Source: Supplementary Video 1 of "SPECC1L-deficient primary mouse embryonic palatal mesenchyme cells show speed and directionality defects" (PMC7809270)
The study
The authors culture primary mouse embryonic palatal mesenchyme (MEPM) cells, taken from the palatal shelves of E13.5 embryos, and use live imaging to test what the cytoskeletal protein SPECC1L and PI3K-AKT signalling do in their movement.

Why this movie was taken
It compares three cultures in a wound assay. Cells were seeded at superconfluent density in silicone inserts; removing the insert leaves a cell-free gap (nominally 500 µm wide) and imaging starts then. Three panels are stacked: top, WT, wild-type cells; middle, MUT, Specc1l cGT/ΔC510 compound heterozygous mutant cells; bottom, MUT + YP, mutant cells given 100 µg/mL 740Y-P, a peptide activator of the PI3K-AKT pathway, from 24 h before imaging and throughout. Phase contrast, no fluorescent marker; grey levels show cell outlines and texture only. One frame every 10 min; the printed clock (hours:minutes) runs from 00:00 to 45:40. Scale bar 100 µm.

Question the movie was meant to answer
How do the cells and the cell-free gap change over time in each of the three cultures, and do the cultures differ?

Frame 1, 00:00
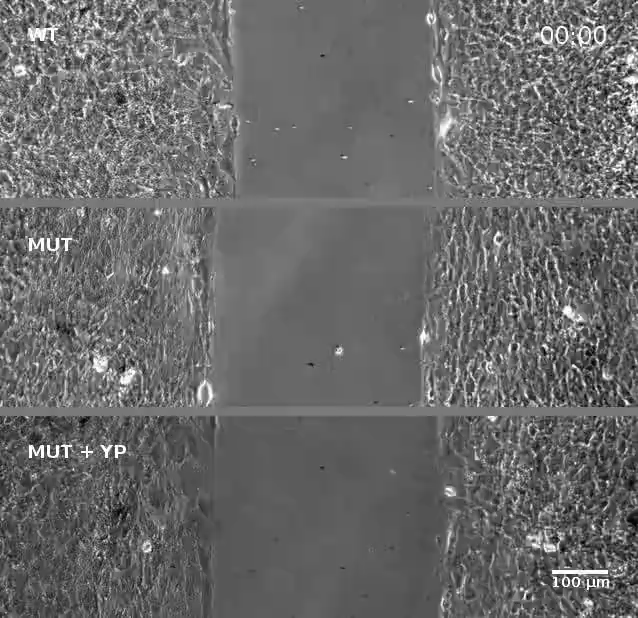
Palatal mesenchyme cells are the fibroblast-like, largely neural crest-derived cells that fill the embryonic palatal shelves, and their movement is thought to help the shelves rise and meet. Here they form three superconfluent sheets, each just released from a barrier. With contact lost on one side, border cells normally polarise toward the open side, push out actin-driven lamellipodia, grip the substrate through integrins and pull on their neighbours. SPECC1L associates with actin and microtubules; in other work its loss over-stabilised cell junctions and lowered PI3K-AKT signalling, and activating PI3K-AKT reversed the junction change (PMC4726231). PI3K-AKT also promotes protrusion at the leading edge. The experiment asks whether altered SPECC1L slows this advance, and whether 740Y-P, which engages the p85 subunit of PI3K, restores it.

At this moment no culture has begun to migrate. The borders are still nearly straight, moulded by the insert, and many edge cells lie along them rather than pointing into the gap. Behind them the cells are tightly packed. Untreated mutant cells on both sides lie parallel to the edge much more than wild type, and so do treated mutant cells on one side but less on the other, so genotype, insert geometry or seeding could each contribute. A few rounded, bright cells are probably dying, dividing or loosely attached. By the scale bar the gaps measure roughly 350 to 400 µm, widest in the treated mutant, so later closure must be judged against each starting width.

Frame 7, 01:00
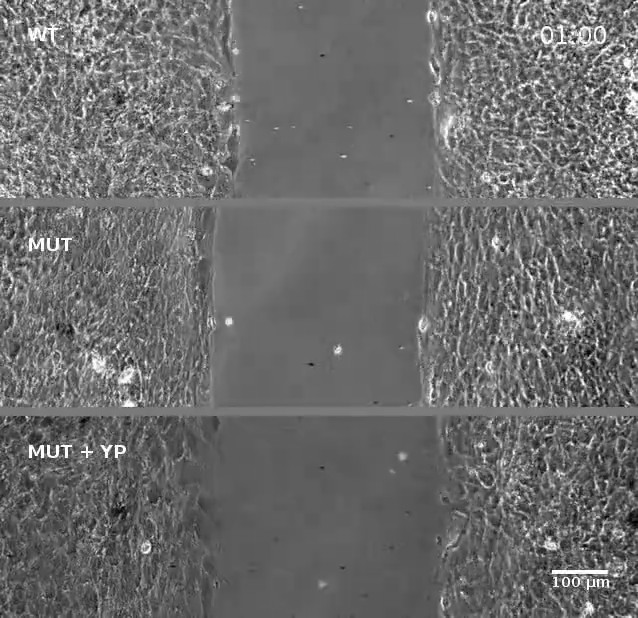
In the first hour all three sheets stay in the lag phase: none has moved measurably into the gap, so there is no difference in closure yet. Border cells are probably still remodelling actin and adhesions that were set against the insert wall, because traction comes only after protrusions grip the new substrate.

The edges are beginning to lose their moulded line. Some wild-type border cells bow outward, with notches between neighbours, and the treated mutant's border looks more scalloped, which suggests early spreading. The untreated mutant border stays smoother, with cells still lying along it. This is too slight to credit to PI3K activation.

On the mutant border, a rounded cell lengthens at about 00:30 and has lost its bright, rounded form by 00:40. It may have divided and respread, though detachment is possible because daughters are not clearly resolved. Bright bodies changing place within the gaps are probably floating cells or fragments, not migrating pioneers.

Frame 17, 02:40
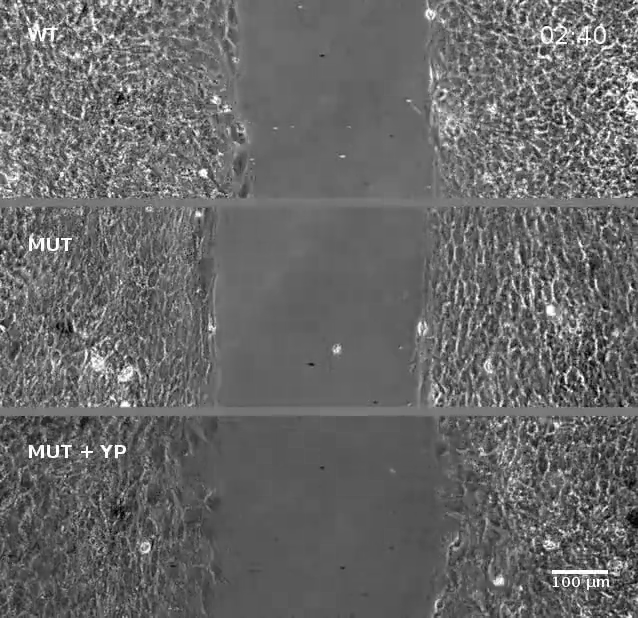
Wild-type border cells are starting to leave the lag phase by protruding locally, before the sheet as a whole advances. On one border, a few cells spread roughly 20 µm into the gap. On the opposite border, a cell puts out a slender process by 02:10, which is only a thin strand by 02:40. It was probably testing the substrate, with actin extending the process and weak adhesions failing to hold all of it. Just behind, a bright, thickened patch of cells fades, consistent with piled-up cells flattening now that there is room.

The untreated mutant borders stay nearly straight and barely move, their cells still parallel to the edge, apart from a slight outward spread at one spot. The treated mutant border becomes more uneven, with cells bulging out about 10 µm in places. That could reflect PI3K-driven protrusion, but its looser edge was already present before migration, so early packing remains an alternative. All three gaps remain wide open, so these are differences in edge behaviour, not yet in closure.

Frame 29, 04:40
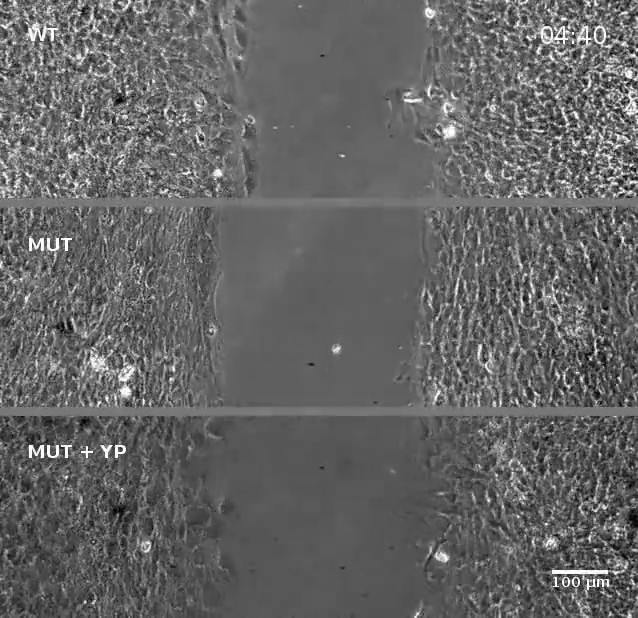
Wild-type and treated mutant cells have begun to migrate, while untreated mutant cells mostly hold the edge. On one wild-type border, cells break out where the slender process had been: by about 03:40 the tips of an outgrowth already lie roughly 80 µm ahead of the original edge, and they hold there to 04:40 while one cell within it begins to shorten and brighten from about 04:10. That thin strand was therefore probably an early step in a successful exit. The bright patch behind it did not simply flatten, as I suggested earlier: a rounded cell appears there by 04:40, perhaps dividing or detaching.

Along one treated mutant border, cells turn toward the gap and extend fine, fan-like processes about 25 µm or more, while the opposite border advances in broad bulges. This reorientation fits PI3K-supported protrusion, though looser packing could also favour it.

Untreated mutant cells spread thin margins about 10 µm, more at one spot, but most still lie parallel to the edge. One border cell there had been compact since the start; it becomes spherical at 03:20-03:30 and is gone by 03:50, having respread, detached or divided.

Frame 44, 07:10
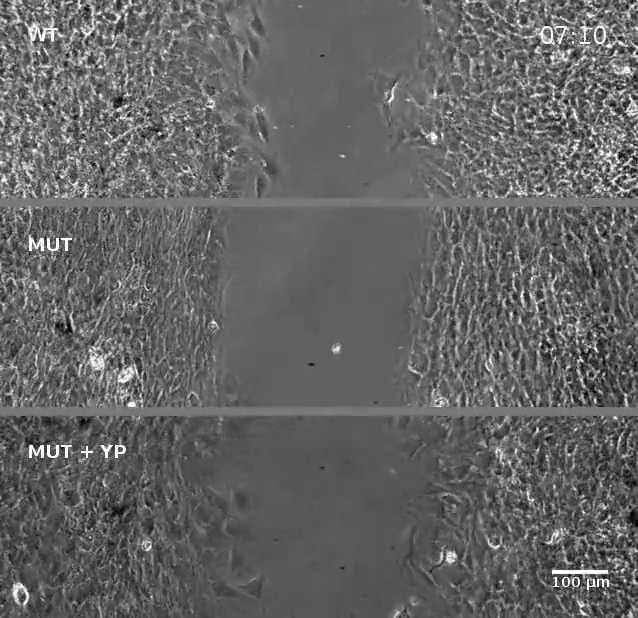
Wild-type migration is spreading from a few pioneers to more of the sheet. One border advances roughly 30-40 µm as its cells become separate, tapered shapes angled into the gap. On the other, cells behind the edge now stretch toward the opening, so polarity probably extends inward, through pulling by leaders or relief of crowding. The leading outgrowth there gains little: a pioneer rounds by about 05:30-06:20, then spreads thin again by 07:10, consistent with division, though daughters are unresolved. The bright cell beside it stays rounded throughout, making my earlier suggestion of division unlikely; it is probably dying or loosely attached.

Treated mutant cells spread individually, some with spaces between them; after 06:20 one extends a broad, fan-like front about 50 µm ahead. This fits PI3K-supported protrusion, but looser packing could still contribute.

Untreated mutant cells creep forward as a smooth margin, about 15-25 µm on one side and barely on the other. Most remain parallel to the edge, so their clearest deficit so far is turning and breaking out, rather than spreading itself.

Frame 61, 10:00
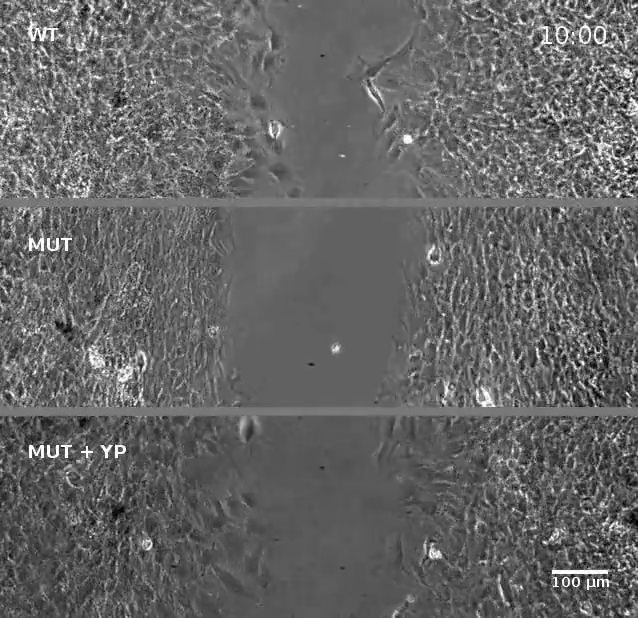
The three cultures now differ in closure as well as edge behaviour. Wild-type cells keep advancing from both borders, leaving roughly 140 µm between the nearest fronts. Their leading pioneer gains only another 20-30 µm, but it is no longer alone: a second spindle cell leaves the sheet at about 07:40 and by 09:30 reaches the pioneer with a long arm, so the two form a chain back to the sheet. Contact with a cell ahead may guide such followers. On the facing border a cell contracts to a bright spindle by 09:00 and is compact by 10:00, perhaps entering mitosis or retracting.

In the treated mutant, neighbours catch up with the fan-fronted cell, which itself gains little, so advance is becoming shared. The gap is about 220-240 µm despite having started widest, which fits PI3K-supported migration, though looser packing remains possible. The treated sheet that began strongly edge-parallel has moved about 80 µm, against 25-35 µm for the untreated mutant borders, so that starting alignment alone does not hold cells back.

Untreated mutant cells still lie parallel to the edge, leaving about 300 µm. Deep in this sheet, a cell rounds at 08:10, forms a doublet by 08:40 and respreads by 09:00, almost certainly a division. These cells can therefore still cycle, and slow closure does not look like general ill health.

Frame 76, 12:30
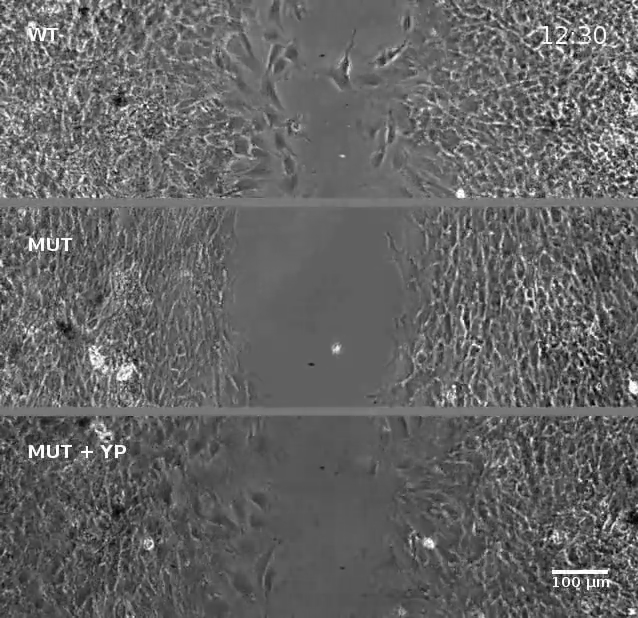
Wild-type closure is now led by separate crawling cells rather than a straight front. The pioneer slides up to the cell that had reached it, is round only at 10:50, and then lies along its partner until 11:30. By 11:40-12:00 they part, one stretched ahead in the gap and one nearer the sheet. Two cells were already there before the rounding, which was very brief, so they probably overlapped and separated rather than divided. On the facing border, tapered cells fan into the gap, leaving the nearest fronts about 60-80 µm apart. The long-rounded cell leaves its place after 10:50, as two neighbours round beside it, which supports loose attachment.

Treated mutant cells advance more slowly, to roughly 185-220 µm. On one border, cells several rows back are drawn out toward the gap, so polarity is spreading inward, as it did earlier in wild type. This fits PI3K support, but closure still lags wild type from a wider start.

Untreated mutant cells leave about 270-290 µm across most of the gap. A thin process lifts away from one border by 11:40, and a few cells angle outward near one end. They can therefore begin to break out, but most still lie parallel to the edge.

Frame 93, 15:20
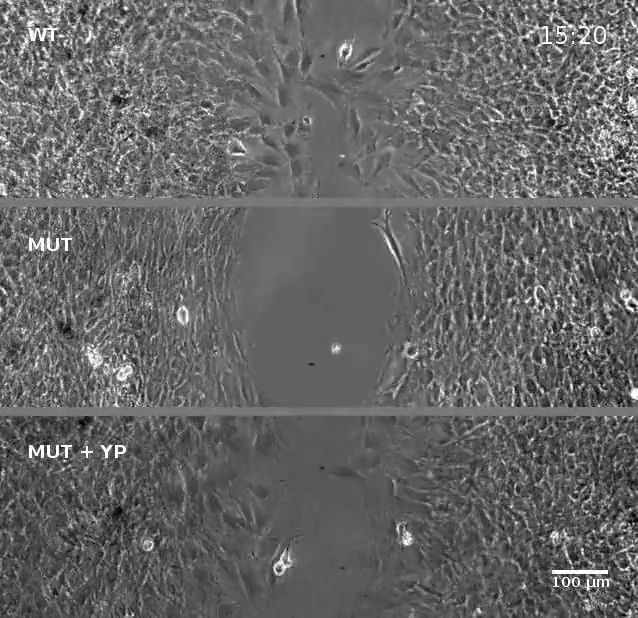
Wild-type cells are beginning to bridge the wound. Near its middle, a thin process from one side now reaches cells on the other, though firm contact is unresolved; below, the fronts are about 50-60 µm apart. Wild-type cells now fan inward on both sides. The foremost of the two central cells rounds by 13:00, is a smooth sphere from 13:10 to 13:40, and remains compact through 15:20 with only short processes. That is too long for ordinary mitosis and looks more like retraction or failing adhesion.

Treated mutant cells continue advancing. A broad, flat outgrowth narrows the gap locally to about 100 µm, with roughly 170 µm elsewhere, and a bright cell at that border shifts about 40 µm forward, crawling or carried by neighbours. Rounded pairs at 14:00-14:20 are gone by 14:50, consistent with division, so proliferation may help fill space, although reorientation supports migration.

Untreated mutant cells barely advance, leaving about 270 µm across mid-gap. One long border cell becomes more prominent yet stays nearly parallel to the edge, again suggesting a deficit in turning outward.

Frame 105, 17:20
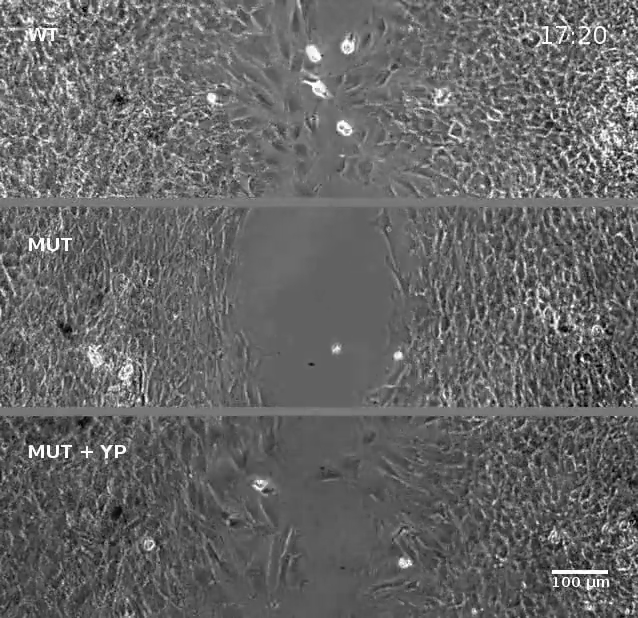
Wild-type cells now span the upper and central gap, and several of them abruptly change shape. By 16:20 spindle cells from opposite sides overlap mid-gap, but between 16:40 and 17:20 at least three round up there, beside the pioneer that is still compact. They may be entering mitosis after release from crowding, or retracting on contact with opposing cells; daughters would decide. Below them, about 40-60 µm remains.

Treated mutant cells still migrate. A spread cell leads one front forward roughly 30-40 µm, leaving about 80 µm there and 145 µm elsewhere. On the facing border, a bright cell respreads by 16:00, and two parallel spindle cells lie there by 17:20, suggesting division.

Untreated mutant cells still leave about 270 µm mid-gap. The long border cell contracts at 15:40 but re-extends along the edge by 16:00, so it can remodel without turning outward. Two cells near one end round at 16:00-16:20 and flatten by 17:00, consistent with division; cell-shape dynamics continue without matching closure.

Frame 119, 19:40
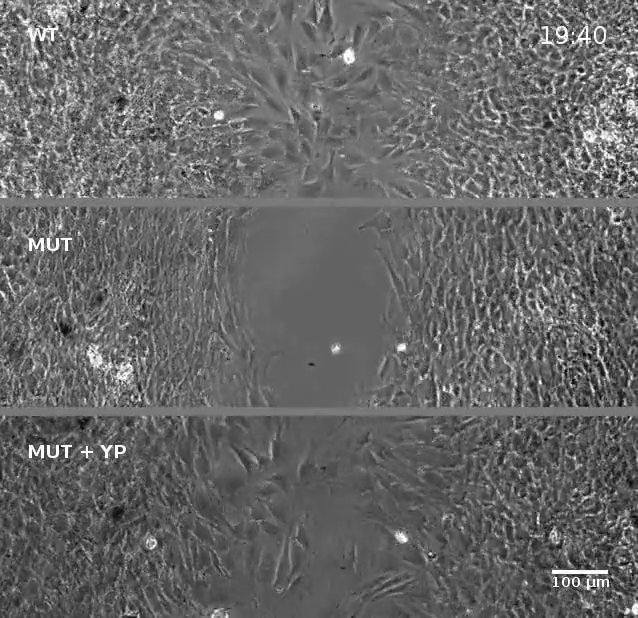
Wild-type cells have almost closed the wound: opposing cells now interleave along most of the midline, leaving only small spaces between them. The rounding at mid-gap was mostly mitosis. Of the three cells that rounded beside the pioneer, two become clear doublets at 17:30 and separate into paired bodies by 17:40, while the third flattens by then. Another cell rounds at 18:10 and is a doublet at 18:20. Cells therefore divide just as the fronts meet. The pioneer is the exception: it remains a compact sphere through 19:40, more than six hours after rounding, so it has probably lost its grip or is failing.

Treated mutant fronts keep converging, leaving roughly 80-120 µm across much of the gap, less where a flat cell spans the upper part. At one border a cell is round at 18:10-18:30 and irregular at 18:50, and two spindle cells lie there by 19:20, suggesting division within the advancing front.

Untreated mutant cells still leave about 250-260 µm mid-gap. From 18:10 one border cell holds a tapered process pointing into the gap, so turning outward is possible but rare. Its neighbours, including the long border cell, remain nearly parallel to the edge.

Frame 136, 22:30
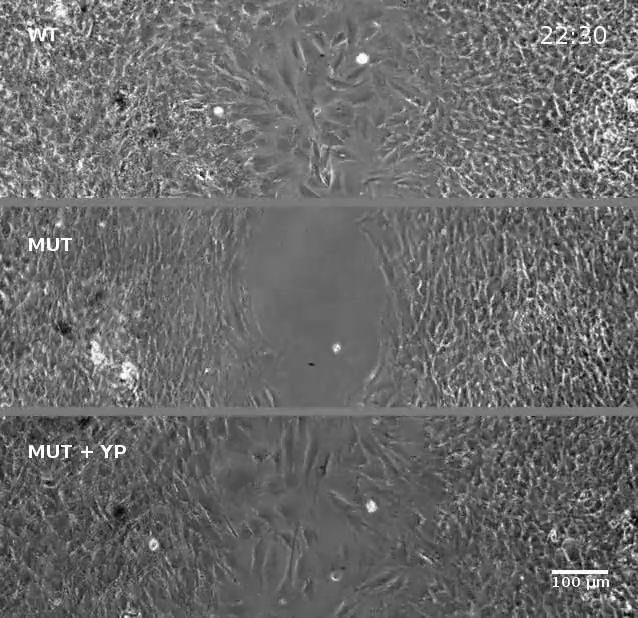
Wild-type cells have joined across the wound and are now rearranging within a nearly continuous layer, as the loss of free edge removes the cue to migrate across. Near one end a cell rounds at 21:00 and loses that form by 21:30, where spindle cells then lie, consistent with division, though daughters are unresolved.

Treated mutant cells reach the bridging stage wild type reached hours earlier: opposing cells approach or overlap in the upper gap, leaving about 40-70 µm below. This further supports PI3K-assisted migration, with looser packing still possible. The bright cell jumps roughly 50 µm between 19:40 and 20:10, then barely moves; that outpaces its neighbours, so it is probably loosely attached, not crawling as I suggested.

Untreated mutant cells still leave about 230-240 µm mid-gap. A bright rounded border cell shifts after 20:10 and stretches along the edge by 21:00. It can adhere and respread, yet aligns with its neighbours around the curved margin, perhaps because tension or cell-cell alignment there favours that direction.

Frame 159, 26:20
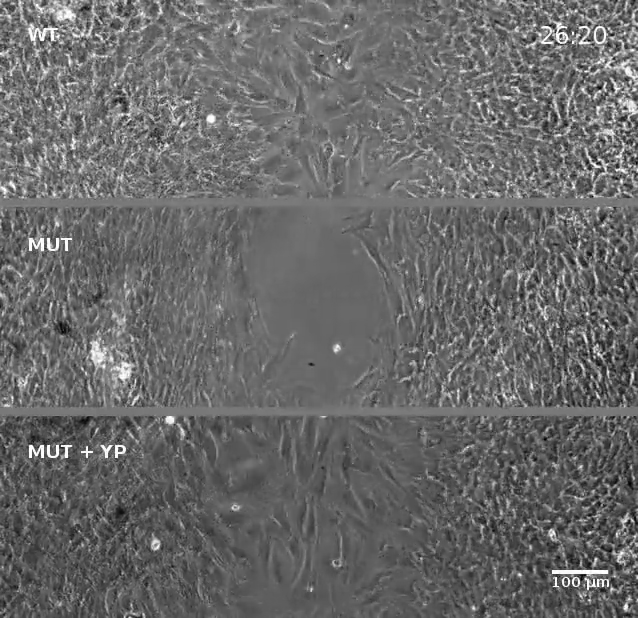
Treated mutant cells have now essentially closed their wound: spindle cells interleave along most of the midline, where 40-70 µm remained lower down, although thin, flat cell margins make the last spaces hard to judge. They reach this stage about six to seven hours after wild type, from a wider start, supporting substantial PI3K-assisted recovery. Many central cells now lie along the former gap, perhaps aligning as opposing fronts meet. The bright cell drifts over 100 µm along the gap between 23:50 and 25:40, strengthening the case for loose attachment.

Wild-type cells continue rearranging within the closed layer. Their former pioneer, rounded since 13:00, becomes irregular after 23:10 and breaks up within about an hour, leaving small specks by 26:20. It probably died after losing its spread form, while its neighbours closed the gap around it.

Untreated mutant cells still leave about 230 µm mid-gap. Toward one end, however, a tapered cell angles inward from 24:20 and reaches farther by 26:20, while opposing cells also protrude. Toward the other end, a border cell holds a process across the edge. Breakout is therefore becoming more common, but mid-gap cells remain edge-parallel.

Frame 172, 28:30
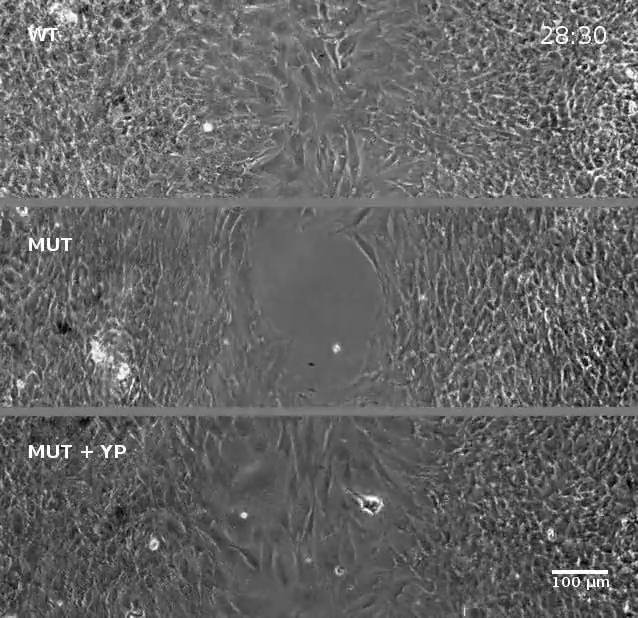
Untreated mutant cells are now closing the wound mainly from its ends, where opposing cells protrude and appear to meet. Thin, flat cells spread across much of the lower opening by 27:50-28:30, leaving a rounded space still about 220-230 µm wide at mid-gap. The inward-angled cell there is no longer distinct as a projecting tip after about 27:20, probably because it withdrew or was overtaken by neighbours. Cells around the remaining space follow its curved rim, so local bridging occurs without most border cells turning inward. Tension along this rim could help align them, but the movie cannot show force.

In the closed cultures, remodelling replaces advance. Wild-type central cells form slender, gap-parallel groups, more prominent by 27:50, while the granular remains of the pioneer are no longer distinct. Treated mutant cells keep a similar midline alignment, and one rounded cell there loses its long process by 28:30, consistent with retraction. A spread cell near the midline draws in to an irregular bright shape with processes at 28:30, so it is contracting, perhaps to enter mitosis.

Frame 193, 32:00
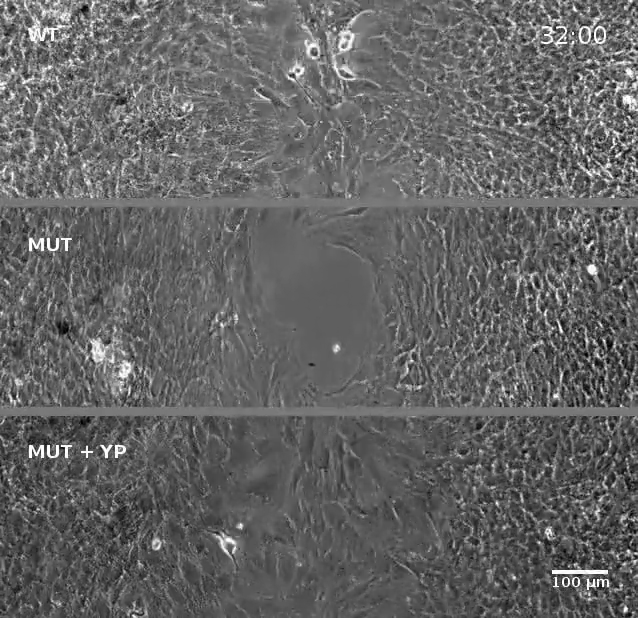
Untreated mutant cells are still closing the wound by advancing around the whole rim of the remaining space, but slowly: it loses about an eighth of its area, and its widest part narrows only from about 220 to 210 µm. Most progress comes from cells filling in at the lower end, with a little creep from the side margins. Cells at the upper and lower rims still curve along it. Behind one lower margin, though, more cells now slant toward the opening, so inward turning is spreading slowly. Tension along the rim could contribute, but ordinary crawling would also explain this. One rim cell rounds at 31:40, is pinched into two lobes at 31:50 and has flattened by 32:00, very likely a division, and another behind the lower rim does much the same, so division adds cells beside the space.

In the closed cultures, cells divide and change shape. Several wild-type cells round up near the upper midline between 31:30 and 32:00; division or contraction is possible, and daughters would decide. In the treated mutant, the contracted cell shows two adjacent bodies at 28:50 and has spread by 29:10, consistent with division. An oval cell also appears at 29:00 and is gone by 29:40, again consistent with division. Another is contracted with branched processes by 32:00.

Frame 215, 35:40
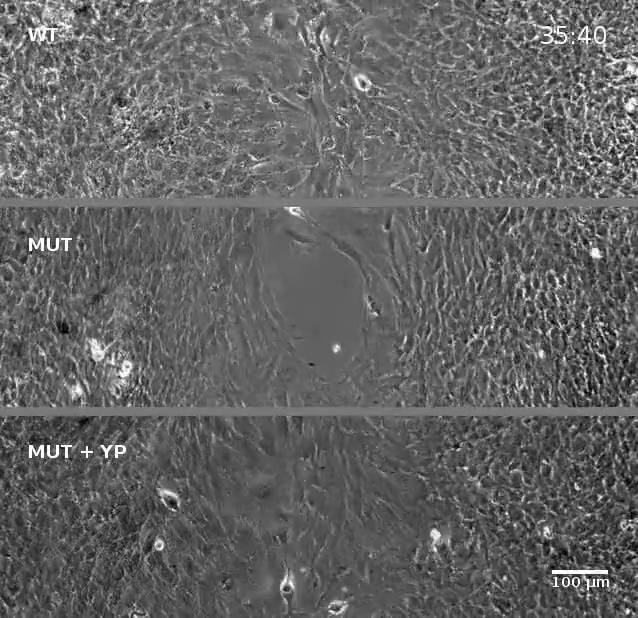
Untreated mutant cells keep closing the wound from all round the rim, narrowing it from about 210 to 160-165 µm at its widest and filling in the lower end. They lose over a third of the remaining area, more than twice the pace of the previous interval. Long cells still arc along the upper rim, and those beside the lower margin now mostly follow its curve, so the inward turning I described has not clearly progressed. Rim cells probably creep sideways through thin margins, perhaps helped by rim tension. One rim cell is spherical at 35:00-35:10, two-lobed at 35:20 and flattened by 35:40, so it very likely divided at the edge.

The closed cultures keep remodelling and dividing. The wild-type cells that rounded near the midline lose that form by 32:20, fitting division or brief contraction; another is round at 35:10 and two-lobed at 35:20, and gap-parallel cells draw into a denser cord by 35:40. In the treated mutant, the contracted, branched cell is fully spherical at 32:20-33:20, elongates by 33:50, and two parallel slender bodies lie there by 34:10, making mitosis likely.

